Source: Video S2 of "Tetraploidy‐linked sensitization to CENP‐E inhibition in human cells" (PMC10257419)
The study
The authors compare how isogenic human HAP1 cells of different ploidy respond to anti-mitotic compounds, including the CENP-E inhibitor GSK-923295 (CENP-E is a mitotic kinesin that helps move chromosomes to the metaphase plate) and paclitaxel. They use proliferation assays, diploid-tetraploid co-cultures and live imaging of mitosis.

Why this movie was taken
It is the solvent (DMSO) control for tetraploid cells, to be compared with DMSO-treated diploids and with drug-treated cells. Tetraploid HAP1 cells stably express histone H2B-mCherry, which labels chromatin; it is shown here in greyscale as a single panel. In the co-culture, diploids carry H2B-EGFP instead, a different colour channel. Wide-view live imaging with a 20x objective at 37 °C; each frame is a maximum projection. There are 16 frames, played at 1500x real time; the frame interval is not stated and no clock is printed. Scale bar 10 µm.

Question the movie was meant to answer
How do tetraploid cells go through mitosis without drug, in the behaviour of their chromosomes, the time taken and the outcome?

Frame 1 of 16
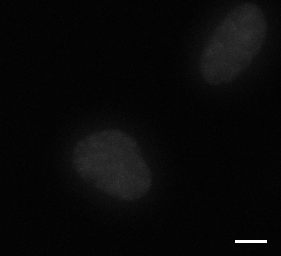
Both tetraploid HAP1 cells are in interphase, or at most only entering prophase: H2B-mCherry fills each nucleus as a faint, almost even haze with a smooth oval edge, so the chromatin is still decondensed and apparently held within an intact envelope. The nuclei are large, roughly 25 µm long, as expected for cells carrying four chromosome sets. The label shows only chromatin, so spindle, centrosomes and cell borders have to be inferred from how the chromosomes behave.

In human cells generally, CDK1–cyclin B drives condensation and envelope breakdown, and then spindle microtubules capture kinetochores. CENP-E walks chromosomes stranded near the poles toward the equator, while unattached kinetochores keep the spindle assembly checkpoint active. Once all are attached, APC/C triggers loss of cohesin and sister chromatids separate. A tetraploid cell must align about twice as many chromosomes as a diploid, and any extra centrosomes could make its spindle multipolar.

With solvent alone, this movie sets the baseline for how completely and quickly these cells align their chromosomes, and whether they split them into two equal sets. Neither nucleus yet shows condensed threads, so which cell will divide, and when, cannot be told from this frame.

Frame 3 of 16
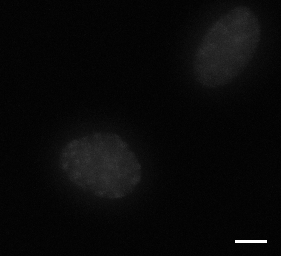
The lower-left cell is probably entering prophase, while its neighbour stays in interphase. Its chromatin is starting to gather into small clumps: H2B-mCherry, nearly even before, is slightly grainy by frame 2 and clearly speckled by frame 3, most distinctly along the nuclear rim. The neighbour's nucleus keeps its smooth haze under the same imaging, so a general change in focus or exposure is an unlikely cause.

In other human cells, rising CDK1–cyclin B activity and condensin II begin compacting chromosomes inside the intact nucleus, and early condensed chromatin is often prominent against the envelope. That fits the rim pattern here. The envelope is probably still closed, because the chromatin keeps a continuous oval boundary. The nucleus has also lost the shallow dents in its sides and become more evenly oval, perhaps as the cell starts to round and the cytoskeletal forces on the nucleus change. No separate chromosomes are resolved yet, so commitment to mitosis remains an inference.

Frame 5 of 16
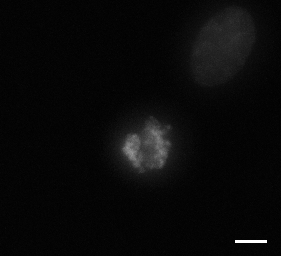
The lower-left cell has now committed to mitosis and is in prometaphase, confirming the earlier inference of prophase. In frame 4 its chromatin was still coarsening into clumps along a closed oval rim. By frame 5 that boundary is gone and the chromosomes form a compact, ragged mass about 15–17 µm across, so envelope breakdown fell between these two frames. H2B-mCherry is much brighter because the same histones are packed into a smaller volume, while the neighbour stays dim and in interphase.

The chromosomes surround a dimmer centre, with a gap on one side. In other human cells, early prometaphase chromosomes often take up such a rosette around the nascent spindle, with kinetochores attached to the sides of microtubules (PMC5832872), which helps bring the chromosomes into the spindle. That is the likely reading here, though a multipolar spindle cannot be excluded. A small piece of chromatin at the edge nearest the neighbour is probably a chromosome not yet gathered in. The whole set has also moved about 14 µm toward the neighbour, perhaps as the cell rounded up and retracted.

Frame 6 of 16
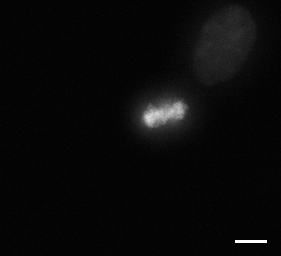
The dividing cell has gathered its chromosomes onto an equatorial plate within a single frame interval, reaching late prometaphase or early metaphase. The open, ragged ring has become a dense bar about 14 µm long and 6 µm thick, seen roughly edge-on. One straight bar implies a spindle with two poles, lying across its short axis, and makes the multipolar spindle considered earlier less likely; a multipolar one would usually give a bent or branched plate. The ends are thicker and brighter than the middle, perhaps because the chromosomes still form a ring around the spindle, now viewed from the side.

No chromosome is visible stranded near either pole, and the outlying piece seen before is no longer separate, as expected if CENP-E and the other congression forces are working in solvent alone. The edges remain uneven, so some kinetochores may still lack stable attachment, and sister chromatids have not separated. The whole set moved another 11 µm or so toward the interphase neighbour, probably with the rounded cell.

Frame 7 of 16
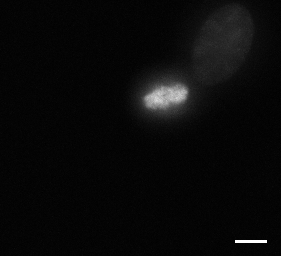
The dividing cell is holding its chromosomes at metaphase and has not yet split them. The plate is still a single mass about 14 µm long, and its outline is more even than before: the tufts projecting from both faces and from the end nearest the neighbour have been drawn in. H2B-mCherry is also spread more evenly along the plate, so chromosomes have probably settled as more kinetochores gained attachments to both poles. No chromosome is visible away from the plate.

The middle has filled out to about 7 µm thick and contains a small dim spot. The plate may have tilted, showing part of its face and a hint of the ring inferred earlier. Early sister separation is an alternative, but no continuous gap divides the mass.

The plate moved about 5 µm along the presumed spindle axis with little turning, so the spindle probably shifted within the rounded cell, or the whole cell moved. The neighbour remains in interphase.

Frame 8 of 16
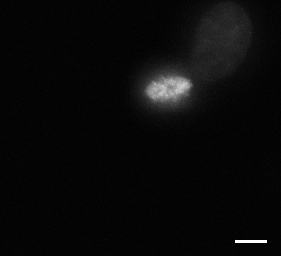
The dividing cell remains in metaphase, with its sister chromatids still joined in one mass. This is the third consecutive frame with a plate. The cell is probably still completing its last kinetochore attachments, or has satisfied the checkpoint but not yet degraded enough securin and cyclin B to split; H2B alone cannot tell these apart.

The plate keeps its length of about 14 µm but has thickened again, from about 6.5 to 7.5 µm, continuing the broadening seen in the last interval. The dim spot near its middle has become larger and clearer, with chromatin all around it. Together these support a tilted, ring-like plate over early sister separation, which should open a gap along the plate's length. In other human cells, chromosomes often leave the spindle's core less crowded, where microtubule bundles run. The softer haze along one face probably comes from chromosomes outside the focal plane as the plate tilts.

No chromosome lies near a presumed pole, so alignment holds. The plate drifted another 2–3 µm along the presumed spindle axis, more slowly than before; the neighbour stays in interphase.

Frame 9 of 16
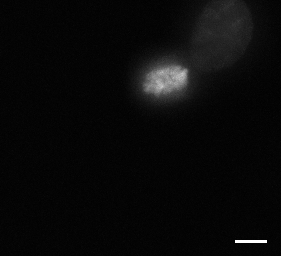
The dividing cell is still in metaphase, now for a fourth consecutive frame, with no visible split between sister chromatids. The plate keeps its length of about 14 µm but has broadened to roughly 8–9 µm, and H2B-mCherry is less intense across it. This fits the same chromatin being viewed more obliquely as the spindle tilts further, though some defocus could contribute. Very early anaphase could also widen the mass, but no continuous gap runs along its length. The previous central dim spot has given way to a thin, short cleft, so the ring-like reading is less secure here.

No chromosome lies clearly apart from the plate, and the slight notch at the end nearest the neighbour is probably just uneven chromosome arms. The plate moved about 3 µm, but the interphase nucleus shifted similarly, so this step is mostly shared cell or field movement rather than the spindle moving within its cell.

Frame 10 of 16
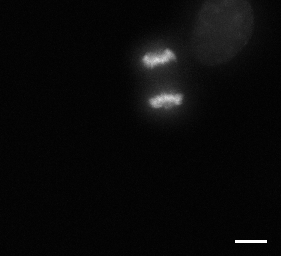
The dividing cell has entered anaphase and pulled its sister chromatids into two separate sets within one frame interval. The sets lie about 13 µm apart on either side of the old plate position, along the axis presumed for the spindle, which confirms that it is bipolar. Underlying this, the checkpoint must have been satisfied: APC/C triggers securin loss, and separase then cuts cohesin. Such a wide gap probably reflects both shortening kinetochore fibres and spindle elongation, which H2B alone cannot separate.

Each set is a bar about 10 µm long and 4 µm thick, its ends bent away from its sister, as expected when chromosomes are drawn toward a focused pole. The two look similar in size and brightness, and no lagging chromosome or bridge is visible between them, though single chromosomes cannot be counted. Both bars are now edge-on, so the broadening in frame 9 was either a temporary tilt or, more plausibly than I allowed, the start of separation. The neighbour remains in interphase.

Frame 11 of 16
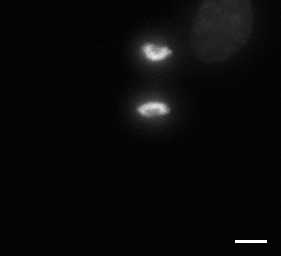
The dividing cell is in late anaphase, carrying its two sister chromatid sets farther apart: their centres are now about 18 µm apart, up from 13 µm. The added distance is less than in the previous interval. Anaphase B probably accounts for much of it, with antiparallel midzone microtubules sliding and cortical motors pulling on the poles, but without a spindle marker continued movement toward the poles cannot be excluded. The axis between the sets turned by roughly 10°, so the spindle probably rotated a little as it lengthened.

Each set has become a smoother, more compact crescent, with its hollow facing its own pole. Kinetochore fibres converging on a focused pole would give this cup, and the smooth outline suggests that trailing arms have been drawn in and chromosomes are clustering, which in other human cells helps one envelope enclose them all. The space between the sets contains no visible lagging chromosome or bridge, and the sets remain similar in size, supporting an even bipolar split. Furrowing cannot be judged from H2B.

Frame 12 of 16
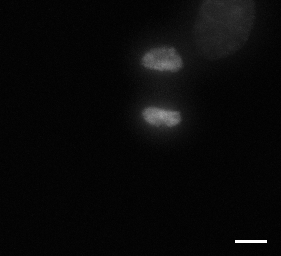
The dividing cell has passed from anaphase into telophase, and both daughter chromatin sets are decondensing. Each has swollen from about 10 × 5 µm to 12–13 µm long and 6–8 µm thick, while H2B-mCherry has dimmed and spread more evenly through it. The neighbour's signal is steady, so bleaching is an unlikely cause. The polar hollows have largely filled, leaving only a shallow indentation in the set farther from the neighbour.

In other human cells, cyclin B loss and phosphatase activity reverse mitotic phosphorylation, letting chromatin loosen while an envelope re-forms and nuclear import helps the nucleus expand. The smoother, closed outlines fit this, but H2B cannot show the envelope.

Separation has stalled at about 18 µm, so spindle elongation has probably ended. The set nearer the neighbour looks larger and dimmer, perhaps from faster decondensation or a different tilt; unequal chromosome content is not established. No bridge or separate chromatin fragment is visible, but cytokinesis still cannot be judged.

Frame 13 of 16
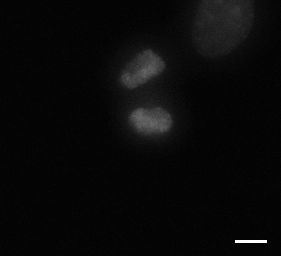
The dividing cell is in late telophase, and its two daughter nuclei are still decondensing and expanding. H2B-mCherry has dimmed further in both while the interphase neighbour stays about the same. The set farther from the neighbour has swollen most, from about 12 × 6.5 µm to 13.5 × 8.5 µm, and the two now look similar in size. The difference I noted in frame 12 was therefore more likely timing or tilt than unequal chromosome content.

The nuclei have also stopped moving as a mirror-image pair. The one nearer the neighbour swung by roughly 40° and moved about 7 µm, the other moved about 3–4 µm with little turning, and the gap between centres fell to about 16 µm. The anaphase spindle is probably no longer holding them parallel, and the daughters may be shifting as they re-spread. That would fit an advanced cleavage furrow, which H2B cannot show. The far nucleus's polar dent has gone and a shallow one now faces its sister, so it is being reshaped or has rolled. No chromatin bridge or micronucleus is visible.

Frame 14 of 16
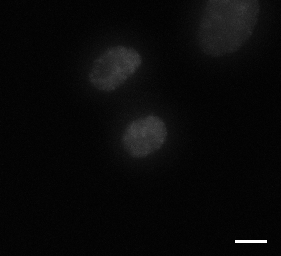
The division has produced two interphase-like daughter nuclei, probably entering early G1. Their chromatin has loosened further: H2B-mCherry is now only somewhat brighter than in the interphase neighbour, and both outlines are smooth. The nucleus nearer the neighbour has grown to roughly 17 × 11 µm, while its sister has lost its dent and rounded to about 15 × 12 µm. In other human cells, import through new nuclear pores drives this expansion. The dim patch in the nearer nucleus lies on the side away from its sister, where its chromatin was already dimmer in frames 12 and 13. It is therefore probably what remains of the hollow on the polar side of the anaphase cup, still filling with chromatin; a re-forming nucleolus is possible but has no marker here.

The nuclei have also moved apart again, from about 16 to 23 µm between centres, farther than at any point in anaphase. The neighbour shifted less than 2 µm, so this is not field drift. The daughters are probably re-spreading and crawling apart, which strengthens the case for cytokinesis over one binucleate cell, although abscission remains unseen. Their similar projected areas and the absence of a visible bridge or micronucleus support a balanced split.

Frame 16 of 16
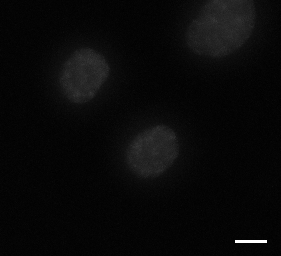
The two daughters have settled into interphase, presumably early G1, and are moving apart, probably as separate cells. Their nuclei went from 23 to about 29 and then 32 µm between centres, and in different directions, so this is not field drift. That makes completed cytokinesis much more likely than a binucleate cell, though a thin intercellular bridge would be invisible with H2B.

Both nuclei have expanded to roughly 18 × 15 µm, and H2B-mCherry has dimmed almost to the neighbour's level, as chromatin loosens and nuclear import probably continues. Their texture is still a little coarser than the neighbour's, so decondensation may not be complete. The elongated daughter has rounded to match its sister, and its dim patch has faded as its chromatin spread more evenly.

No micronucleus is visible. The two nuclei match in size, and their total H2B signals match within a few per cent, each about half the mother's just before envelope breakdown. This supports a balanced, bipolar division, without proving exact chromosome numbers. Envelope breakdown to anaphase took four to six frame intervals. This is one untreated tetraploid division; the neighbour never entered mitosis, so typical timing and error rate need more cells.

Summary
A dividing human cell packs its chromosomes, attaches each sister pair to opposite spindle poles, then waits until the checkpoint is satisfied before separating them. This tetraploid HAP1 cell did so along one bipolar axis. The frame interval is not given, so times are in frames. H2B-mCherry was diffuse in frame 1, clumped by frame 3 (probable prophase), and released from its oval boundary between frames 4 and 5, marking envelope breakdown. The chromosomes formed a ring-like mass in frame 5 and a plate in frame 6, which lasted through frame 9, probably while attachments matured and APC/C became active. The plate broadened steadily from about 5.5 to 8.5 µm, probably by tilting. Frame 10 showed two sister sets 13 µm apart. They reached 18 µm in frame 11, probably with help from spindle elongation, and began decondensing in frame 12. By frame 14 the daughter nuclei looked interphase-like; by frame 16 they were about 32 µm apart, making completed cytokinesis likely. Spindle, envelope and furrow were inferred throughout. The neighbour stayed in interphase.

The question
The movie answers this partly. Without drug, this tetraploid cell aligned its chromosomes with none visibly left at a pole (frames 6–9), separated them into two similar sets without a visible laggard or bridge (frames 10–11), and formed two similar nuclei without a visible micronucleus (frames 14–16). Chromosomes away from the plate are readily seen in the study's movie of a tetraploid cell with the CENP-E inhibitor, so their absence here is informative. The daughters also carry matching total H2B signals, each about half the mother's. The outcome for this cell is therefore fairly clear, although a small miscount would escape H2B at this resolution. Timing is only relative: envelope breakdown to anaphase took four to six intervals, which cannot be converted to minutes here. One division cannot give a typical duration or error rate, or show how tetraploids differ from diploids or drug-treated cells.

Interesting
1. The chromosomes reached a plate within one or two intervals of envelope breakdown, yet the plate persisted for four frames. Completing or signalling attachment, rather than bulk congression, may therefore limit the timing of this mitosis. It need not be a tetraploid feature: the study's DMSO-treated diploid cell also shows a forming or complete plate for about four frames before anaphase, comparable if the frame interval is the same. Confidence is low to moderate: one cell of each ploidy, and slight misalignment could be hidden. Imaging Mad2 at kinetochores and cyclin B1 levels at faster intervals, in diploids and tetraploids, would test this.

2. The chromosomes travelled about 30 µm toward the neighbour by frame 9, and one daughter later moved back toward the mother's original area. The movement is clear; its cause is not. The rounded cell may have been pulled by uneven adhesion, with a daughter re-spreading along retraction fibres. A membrane or actin marker and micropatterned adhesion would test this.

3. The set nearer the neighbour looked larger and dimmer in frame 12, then its sister caught up. The total H2B signals of the two sets matched within a few per cent, which argues against unequal content. Decondensation may be slightly asynchronous, but tilt is equally plausible, so confidence is low. Three-dimensional imaging with lamin and nuclear-import reporters could distinguish them.

